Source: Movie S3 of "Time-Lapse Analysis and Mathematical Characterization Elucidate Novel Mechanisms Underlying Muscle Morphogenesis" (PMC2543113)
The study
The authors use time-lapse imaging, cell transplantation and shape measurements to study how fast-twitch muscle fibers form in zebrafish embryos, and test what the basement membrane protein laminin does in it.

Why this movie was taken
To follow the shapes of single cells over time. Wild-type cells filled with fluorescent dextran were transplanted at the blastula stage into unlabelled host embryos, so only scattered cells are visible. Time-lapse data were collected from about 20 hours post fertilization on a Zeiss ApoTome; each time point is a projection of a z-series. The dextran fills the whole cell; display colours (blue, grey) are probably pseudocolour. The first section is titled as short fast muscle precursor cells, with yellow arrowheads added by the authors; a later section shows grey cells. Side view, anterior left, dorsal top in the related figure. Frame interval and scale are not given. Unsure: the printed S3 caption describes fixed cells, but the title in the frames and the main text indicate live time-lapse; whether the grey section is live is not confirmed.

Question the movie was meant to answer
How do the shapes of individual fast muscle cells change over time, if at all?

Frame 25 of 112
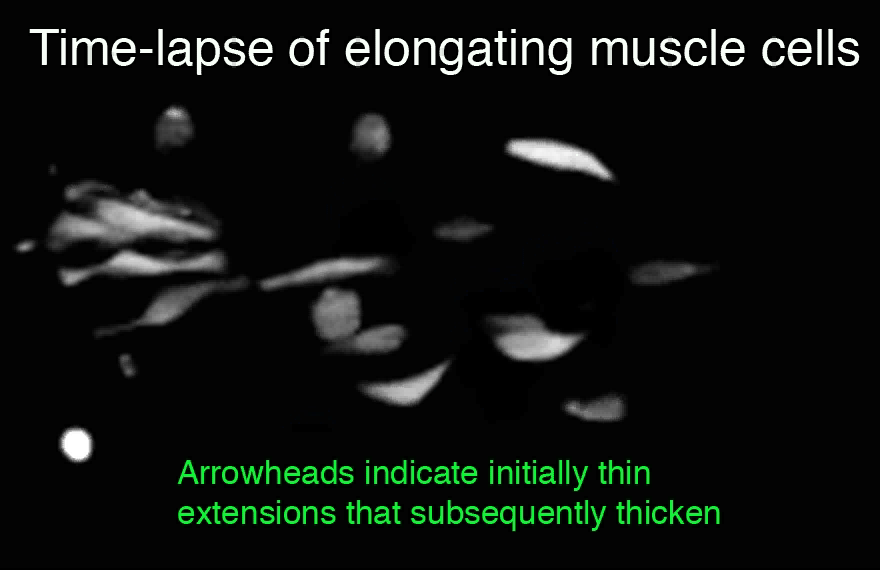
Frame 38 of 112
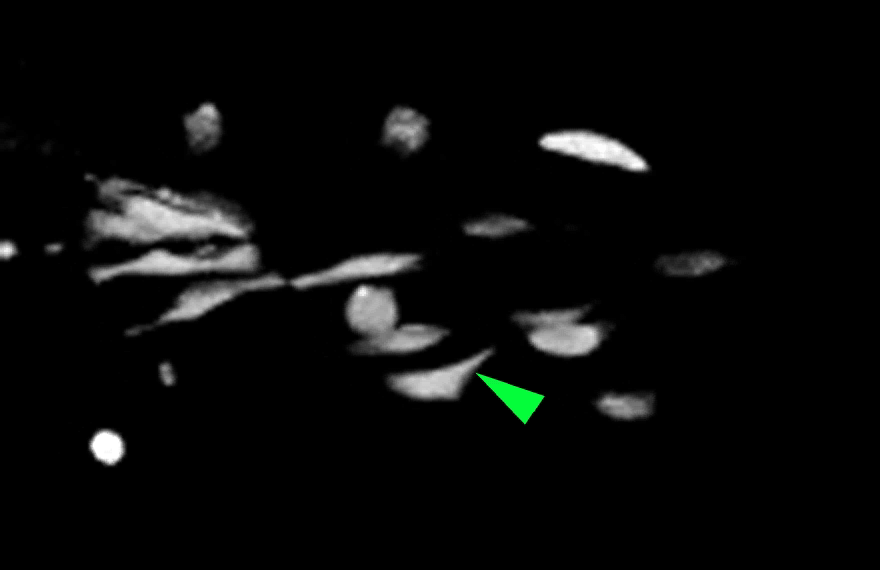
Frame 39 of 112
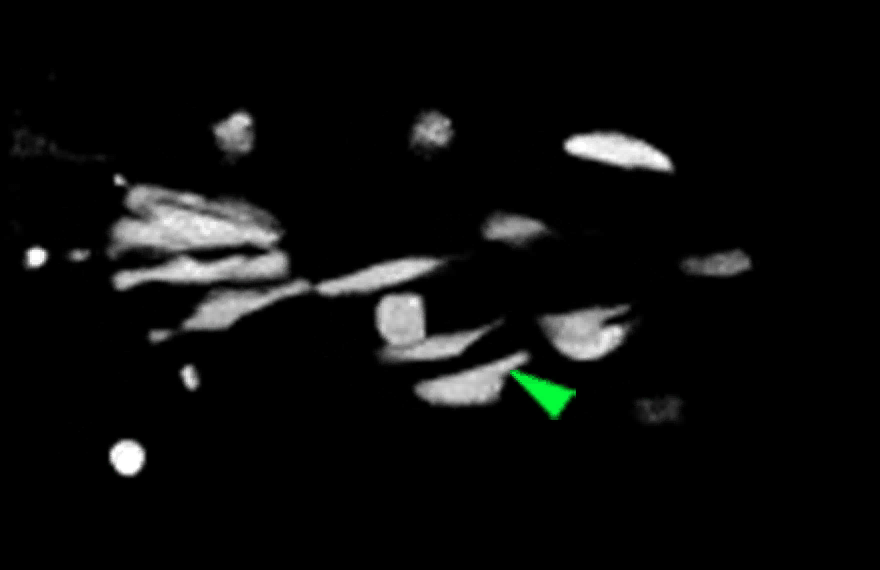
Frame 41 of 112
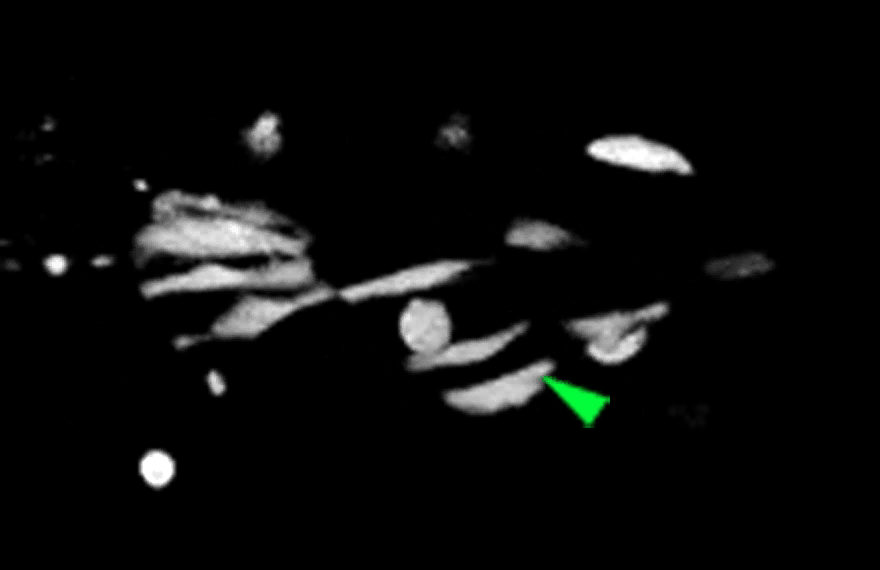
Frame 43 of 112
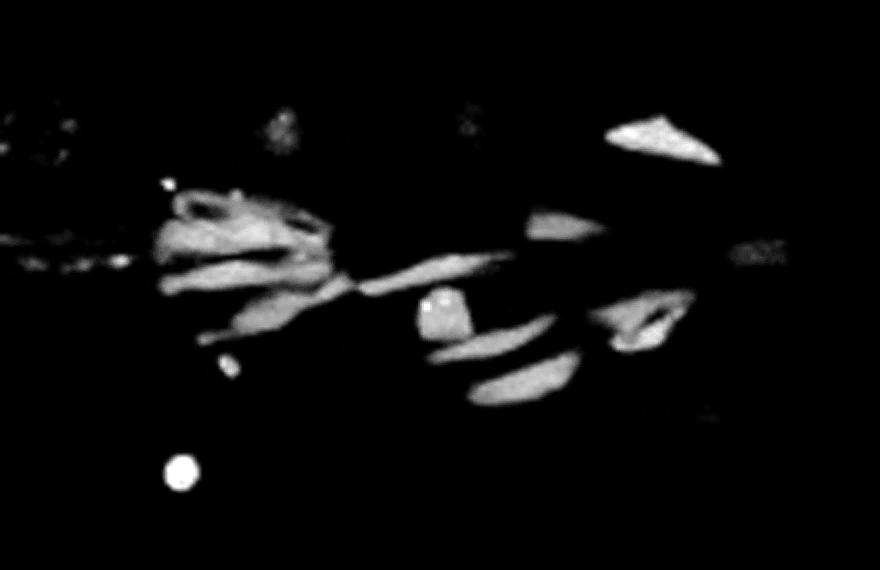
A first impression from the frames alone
Elongation looks anterior-first: the anterior end settles while the posterior end still probes and fills. Seen: in three sections the unfinished end is mostly posterior. The ventral cell (38-43), far-ventral cell (51-62) and posterior pair put out and fill posterior processes. The bundle has a straight anterior edge but a ragged posterior one. The long cell has its bulk anteriorly and a thin posterior neck that fills last. Known: somites form anterior to posterior, so the anterior boundary of each somite exists first. Inference: cells may anchor anteriorly, then search for the younger posterior boundary, giving fast fibers a head-to-tail polarity during elongation. The bipolar cell's thin anterior process is an exception, the examples were chosen by the authors, and the orientation of the zoomed sections is assumed.

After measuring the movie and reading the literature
Muscle cells do not always finish head-end first
In one embryo most labelled muscle cells push out their tail-side end, but in two companion movies with visible somite borders at least two of seven coloured cells hold the tail-side border and grow towards the head, so head-end-first is not a strict rule, although a weak bias cannot be excluded.

Fast muscle precursors must stretch across a somite and attach at both borders. The first reader suggested that they settle at the head-side border first and then search for the tail-side border. Movie S3 cannot test this directly, because its borders are unlabelled.

In the grey field (frames 36-62) I score 5 of 8 cells as extending mostly posteriorly, by thin processes that later thicken, 1 anteriorly and 2 both ways or unclear. Figure 2 shows this field and the long cell with anterior left. The zoomed cell also extends to the right (549 to 595 px, frames 73-74), but I found no figure fixing its orientation.

Other supports are weaker. The bundle's anterior edge is rougher in 8 of 12 sampled frames by a crude measure, though its posterior edge does look ragged late. The long cell already has its full length when its section begins to move (542 px, later 525-575), so a neck fills in between two existing ends and end order cannot be read. The cell below the bundle does the reverse: its posterior tip holds a point contact while a thin anterior process changes.

The companion movies outline every cell and show both borders. Of 7 coloured growing cells, 2 grow clearly towards the head: S1 blue, on the posterior border, sends a thin process 16 px to the anterior border, and S2 green holds the posterior border while its anterior tip advances 18 px. Three grow mainly towards the tail (S1 orange 19 px, S2 red 15, S2 orange 17). Two do both: S1 purple, and S2 blue, which first advances 23 px anteriorly and later re-extends posteriorly. Both directions thus occur in wild-type fast muscle, and the posterior border is plainly present while the cells elongate, which removes the proposed reason for the polarity.

Against my reading, the pooled clean cells still lean posteriorly, 8 to 3. This is compatible with chance (about p = 0.23), but a weak bias is not excluded. All cells were chosen by the authors, and S1/S2 are single planes.

The paper describes growth along the long axis until both ends reach the junction, and its S1 caption says the blue cell reaches the anterior boundary. I found no scoring of end order; the image of Figure 3 was not viewed. Anterior-to-posterior elongation is described for slow-lineage muscle pioneers (PMC3486873), a different cell type.

Seen: both growth directions. Inferred and untested: that a cell grows away from the border it already holds, which fits cleanly in 3 of 5 cells that begin at a border.

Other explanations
1. Anterior-first polarity as a rule. For: 5 of 8 section-2 cells, 3 of 7 S1/S2 cells, the zoomed cell, one S4 cell, and the later phase of S2 blue. Against: S1 blue and S2 green, with borders visible, do the reverse; the posterior border is already present as they elongate. As a rule about 2%. As a weak bias about 20%.
2. Small, author-selected sample in one embryo. For: two section-2 cells are arrowed; 8 cells scored; pooled 8 against 3 is not decisive. About 55% as the reason for the apparent bias; compatible with the main explanation.
3. Geometry: depth tilt, chevron bending or tail stretch making posterior tips appear later in projection. For: the field drifts and tilts, the far-posterior cell nearly vanishes at frames 44-48, and S1 shows about 5 px of stretch. Against: thin processes and filling are clear in bright cells. About 15% as a contributor; not tested directly.
4. Reversed orientation. Excluded for section 2 and the long cell, shown in Fig 2D and 2E with anterior left. Not excluded for the zoomed section (63-78), which I did not find in a viewed figure.

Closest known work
PMC2543113 (source, opened): same cells; protrusion then filling along the long axis, both directions on show, no polarity score. PMC3486873 (opened in passages): zebrafish adaxial cells; the first to elongate lie at the anterior somite border, and a labelled muscle pioneer 'elongates in an anterior to posterior movement'. Same: directional growth of a muscle cell from the anterior border. Differs: slow lineage, not fast fibres. PMC4852425 was seen in search only, not opened. What is left as new: only an unproven weak bias in fast cells; nothing established. The search covers titles and abstracts of open papers only.

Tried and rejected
Automated tip tracking in section 2 merged touching cells and jumped tracks; replaced by magnified viewing and width profiles. Outline skewness as a polarity score: unreliable for curved or overlapping cells. Bundle-edge roughness is crude. Colour segmentation in S1/S2 loses some cells in some frames. Searches on end order, chick myotome and directional elongation gave no direct match in fast fibres.

